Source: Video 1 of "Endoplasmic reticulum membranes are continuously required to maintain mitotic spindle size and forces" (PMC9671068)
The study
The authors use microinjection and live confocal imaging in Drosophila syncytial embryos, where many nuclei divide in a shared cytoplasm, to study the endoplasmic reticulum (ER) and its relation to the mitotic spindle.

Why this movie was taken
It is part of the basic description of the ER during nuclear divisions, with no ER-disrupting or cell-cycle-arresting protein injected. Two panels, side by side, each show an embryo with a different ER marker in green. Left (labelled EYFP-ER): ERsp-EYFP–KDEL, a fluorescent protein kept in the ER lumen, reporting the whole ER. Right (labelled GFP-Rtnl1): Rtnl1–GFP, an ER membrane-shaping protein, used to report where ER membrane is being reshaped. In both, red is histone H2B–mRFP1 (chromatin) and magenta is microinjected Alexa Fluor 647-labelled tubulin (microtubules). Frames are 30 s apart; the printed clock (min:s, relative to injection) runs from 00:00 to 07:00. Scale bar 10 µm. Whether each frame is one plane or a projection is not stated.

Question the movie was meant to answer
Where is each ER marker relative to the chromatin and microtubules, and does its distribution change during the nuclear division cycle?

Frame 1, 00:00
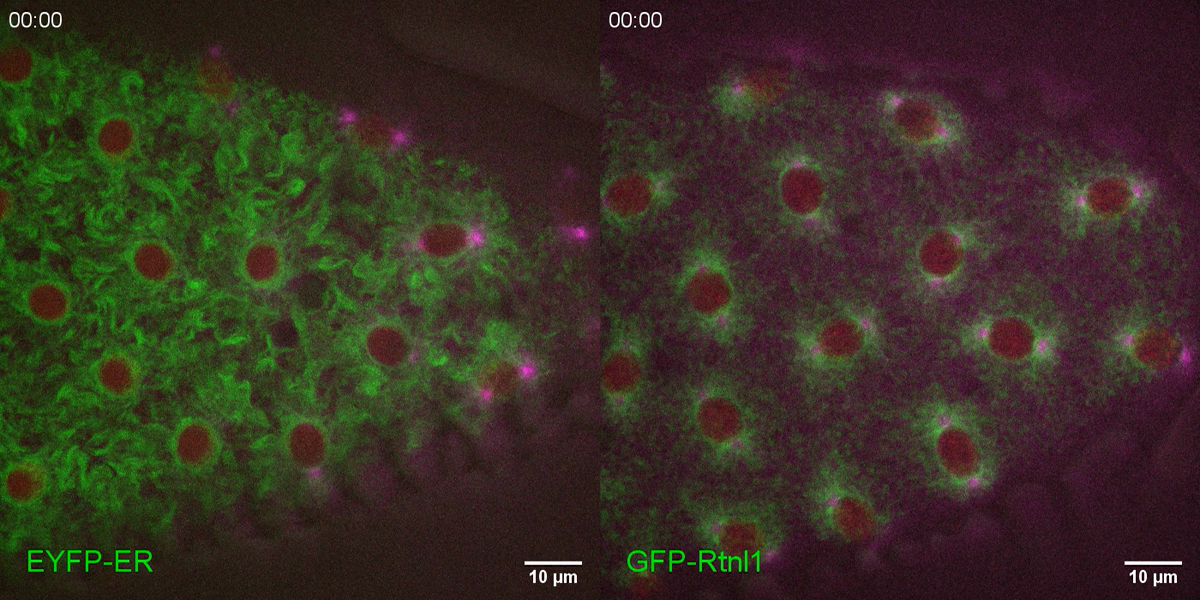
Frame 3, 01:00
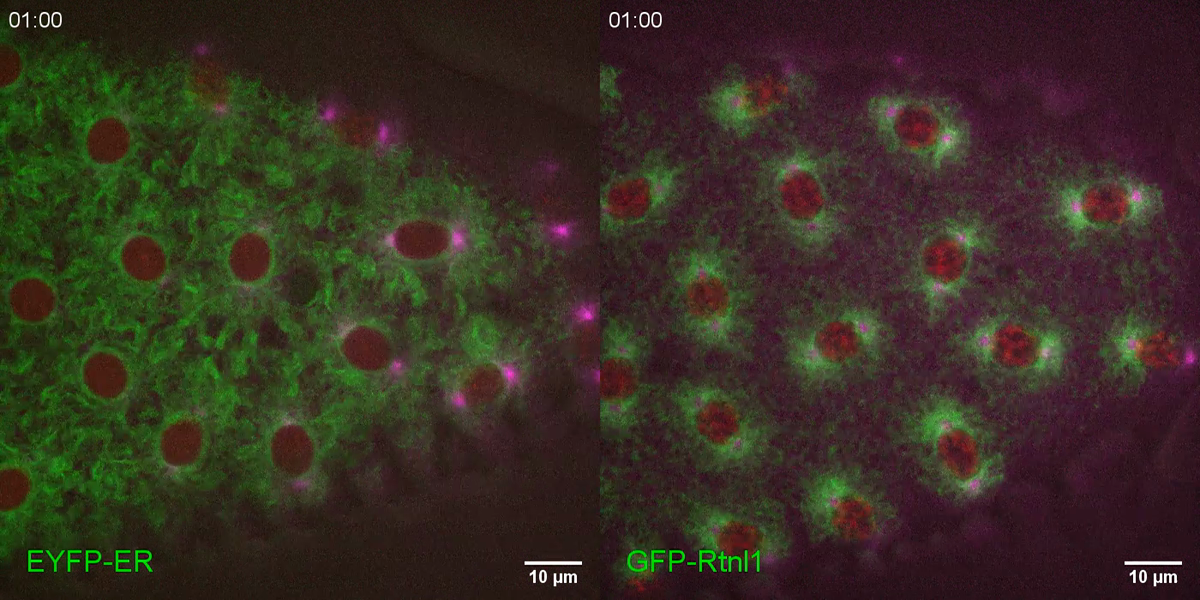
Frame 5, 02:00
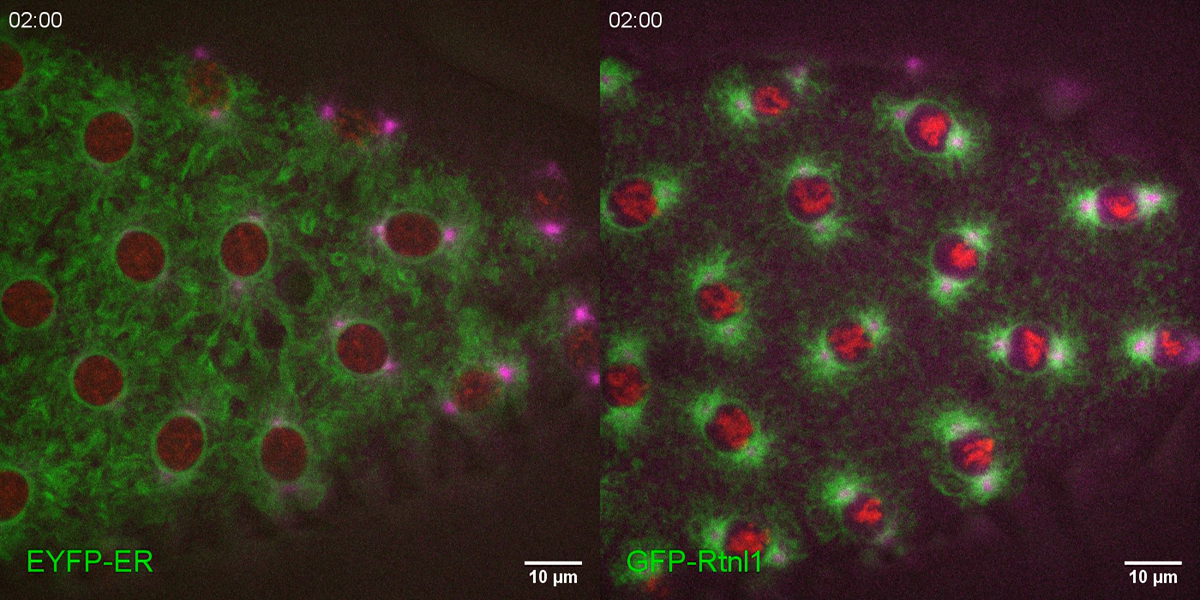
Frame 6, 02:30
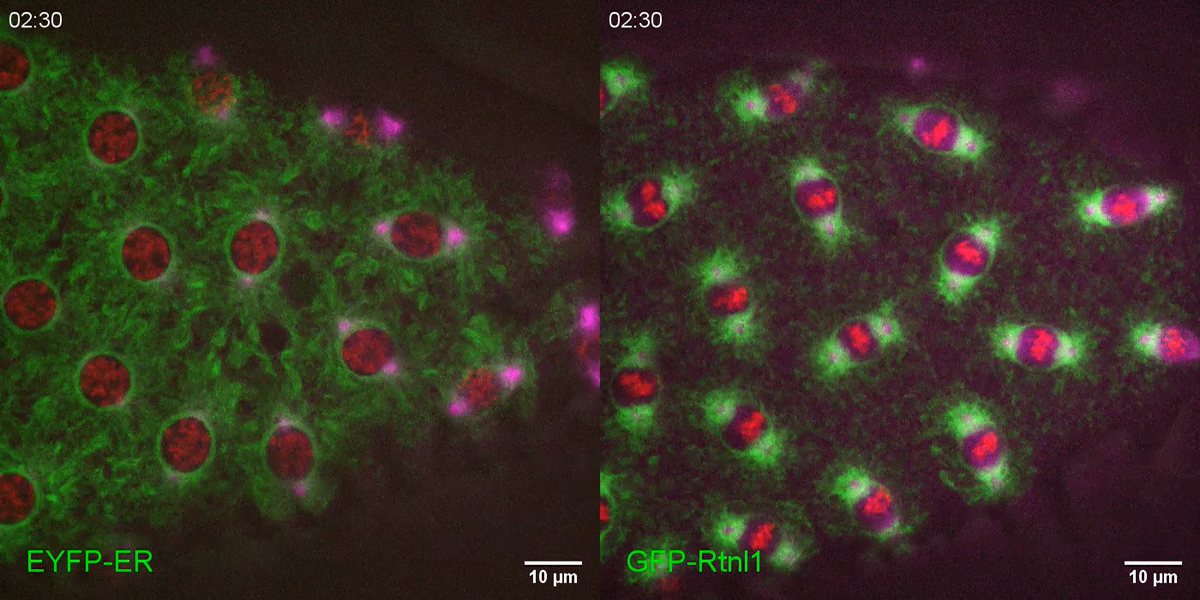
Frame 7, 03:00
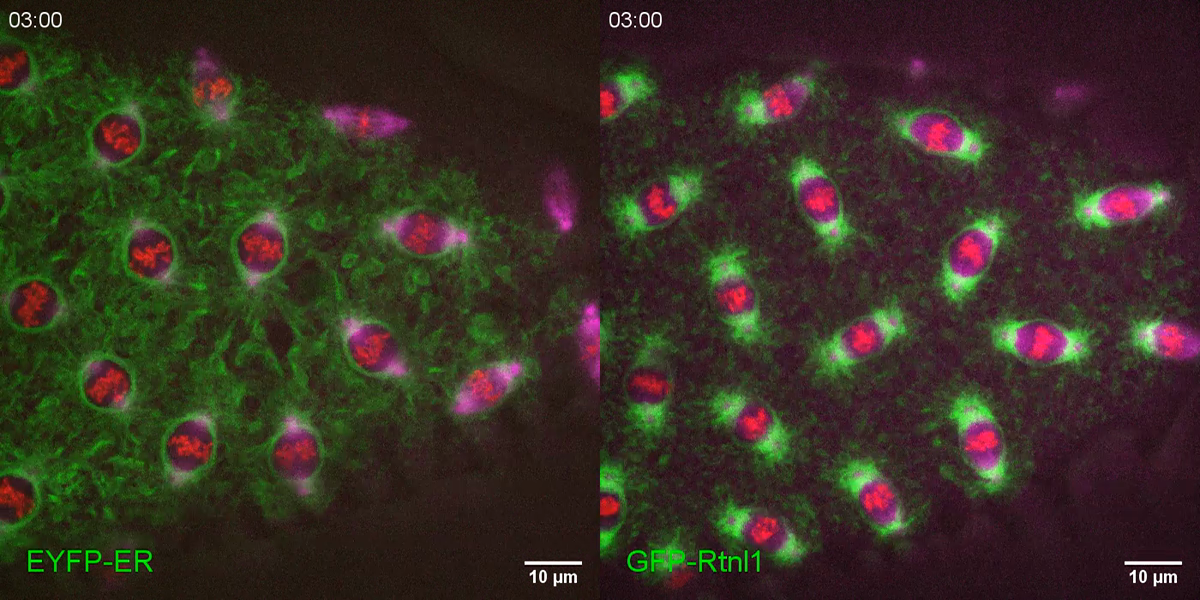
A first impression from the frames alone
Nuclear arrays oscillate along the embryo axis before the anaphase surge, turning tipward around envelope permeabilisation. Seen in frames: in the Rtnl1 embryo, interior nuclei barely move until about 01:00-01:30. They then shift toward the tip by roughly 4 um, peaking near 03:00, and return almost to their start by 05:00, before the large surge of 05:30-06:30. In the lumenal-marker embryo, nuclei first drift away from the tip until about 02:00 (roughly 5 um near the tip, 1-3 um farther back). They creep tipward by about 1-3 um until 03:00, when tubulin enters its nuclei, and drift slightly back by 05:00. The notes describe only the later surge, which has published precedent. Inference: the reversal falls close to nuclear permeabilisation in each embryo although the embryos are out of step, so a cycle-linked cortical or cytoplasmic force change (actomyosin, asters) could drive it. Stage drift or injection recovery is less likely to reverse at a stage-matched time, but two embryos cannot exclude it.

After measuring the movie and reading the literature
Nuclei lurch toward embryo tip entering mitosis
In all four fly embryos that could be tracked into mitosis, the sheet of nuclei shifted one to four micrometres toward the embryo's end as chromosomes condensed, and in three it then slid back, but all four had just been injected at about the same time, so injection is not ruled out as the cause.

The decisive test is missing: no uninjected embryo is available, and all four usable embryos turn within about a minute of each other on an injection clock. Cell-cycle timing is therefore likely, not shown.

What is seen is solid. In the Rtnl1 embryo the array is still until about 1:30, moves 4.1 um toward the tip by 3:00, and has mostly returned by 5:00; 15 of 15 nuclei take part in the main tipward steps. In the lumenal-marker embryo the array first retreats 3.3 um, turns tipward by 1.4 um (13 of 13 nuclei at 2:00-2:30), then retreats another 2.9 um, more than the first reader said. ER texture between nuclei follows the same curves, so cortical cytoplasm moves in bulk. Outside folds hold to about 1 um in the Rtnl1 embryo; the lumenal embryo has no trustworthy outside mark.

Video 5 adds two embryos from interphase to metaphase, before their second injection. Both retreat, then turn tipward as chromatin condenses. Overall the tipward turn occurs in 4 of 4 embryos, the earlier retreat in 3, the later return in 3, and the whole sequence in only 2.

The turn coincides with mitotic entry. Tipward motion and tubulin entry agree within one 30 s frame in both Video 1 embryos; their order cannot be resolved. The more advanced embryo of each pair turns first, by about one frame. Whether each nucleus follows its own breakdown is unsettled: peak follows entry in the Rtnl1 embryo (0.72), but not in the lumenal embryo (-0.48), where peaks run later toward the tip, against the mitotic wave.

Injection recovery is the main rival (about 25%). It could explain the early retreats, and one arrested embryo crept 5.5 um after a second injection. It explains a unanimous reversal less well. Part of the late motion in the right Video 5 embryo may be drift, and the left one's membrane is stationary mainly by eye.

I favour a mitotic-entry-linked displacement of cortical cytoplasm (about 65%). Its force, actomyosin or asters, is untested.

The passages and figures consulted in the source paper do not report it. The kind is published: Idema et al. (PMC3813724) found collective axial displacement after metaphase onset in uninjected embryos, and Wu et al. (PMC8641897) the larger post-anaphase motion. What may remain new is the tipward direction and its coincidence with tubulin entry, in four injected embryos viewed at one end. It is a modest addition.

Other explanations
(1) Injection recovery, locked to the injection clock: about 25%. For: all four turns fall within about a minute on that clock; initial retreat in 3 of 4; one embryo moved 5.5 um after its second injection, and that creep was one-way. Against: a reversal agreed by nearly all nuclei; the more advanced embryo of each pair turns first, though by only about one frame; no comparable reversal after injection in arrest. (2) Stage drift: about 5%. Unlikely in Rtnl1 (folds within about 1 um). V5 right: lower folds within 1.05 um, but upper-right patches drift +1.4 to +1.6 um late, weakly matched, so part of its late tipward run may be shared; the turn itself is not. V5 left: boxes including membrane moved with the embryo (up to -4 um and back); crops and line profiles outside look stationary, but a profile cannot see sliding along the line. Lumenal: not excluded by its own marks. (3) Focus change at a curved tip: about 5%; whether frames are single planes is not stated. (4) Segmentation bias from asters and growing spindles: affects edge nuclei, but ER patches give the same curves.

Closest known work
PMC3813724 (Idema 2013, opened as passages; figures not seen) is nearest: uninjected histone-GFP embryos, collective long-axis displacement after metaphase onset as well as anaphase onset, same wavefront, a 'breathing mode'. Same: stage-linked, pre-anaphase, collective, axial. Left as possibly new: direction (tipward, then back), and coincidence with tubulin entry; the passages read do not state these, but its figures may. PMC8641897 (Wu 2021, opened as passages): poleward-and-back standing wave after anaphase onset, larger; same direction and reversal, later stage. PMC10645513 (opened as passages): cortical-contraction flows in cycles 4-6, much smaller from cycle 7. PMC9259616: abstract only; mentions pulsed division-coupled flows in Drosophila.

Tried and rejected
Rejected on re-check: my earlier statement that motion starts before permeabilisation; the 0.2 min lead is below the frame interval and Rtnl1 nuclei already show rising tubulin at 1:30. Local timing: held in Rtnl1, failed in lumenal, where the spatial order was reversed. Arc and fold registration as a fixed reference in the lumenal embryo: poor or contaminated. V5 left membrane boxes: moved with the embryo because they contained it. Arrest comparison is imperfect: V6 crept 0.8-1.75 um, V10 buffer -1.2 um over 2.5 min, V5 right -5.5 um after injection. Tip is not identified as anterior or posterior. A search for the original yo-yo paper found nothing relevant.

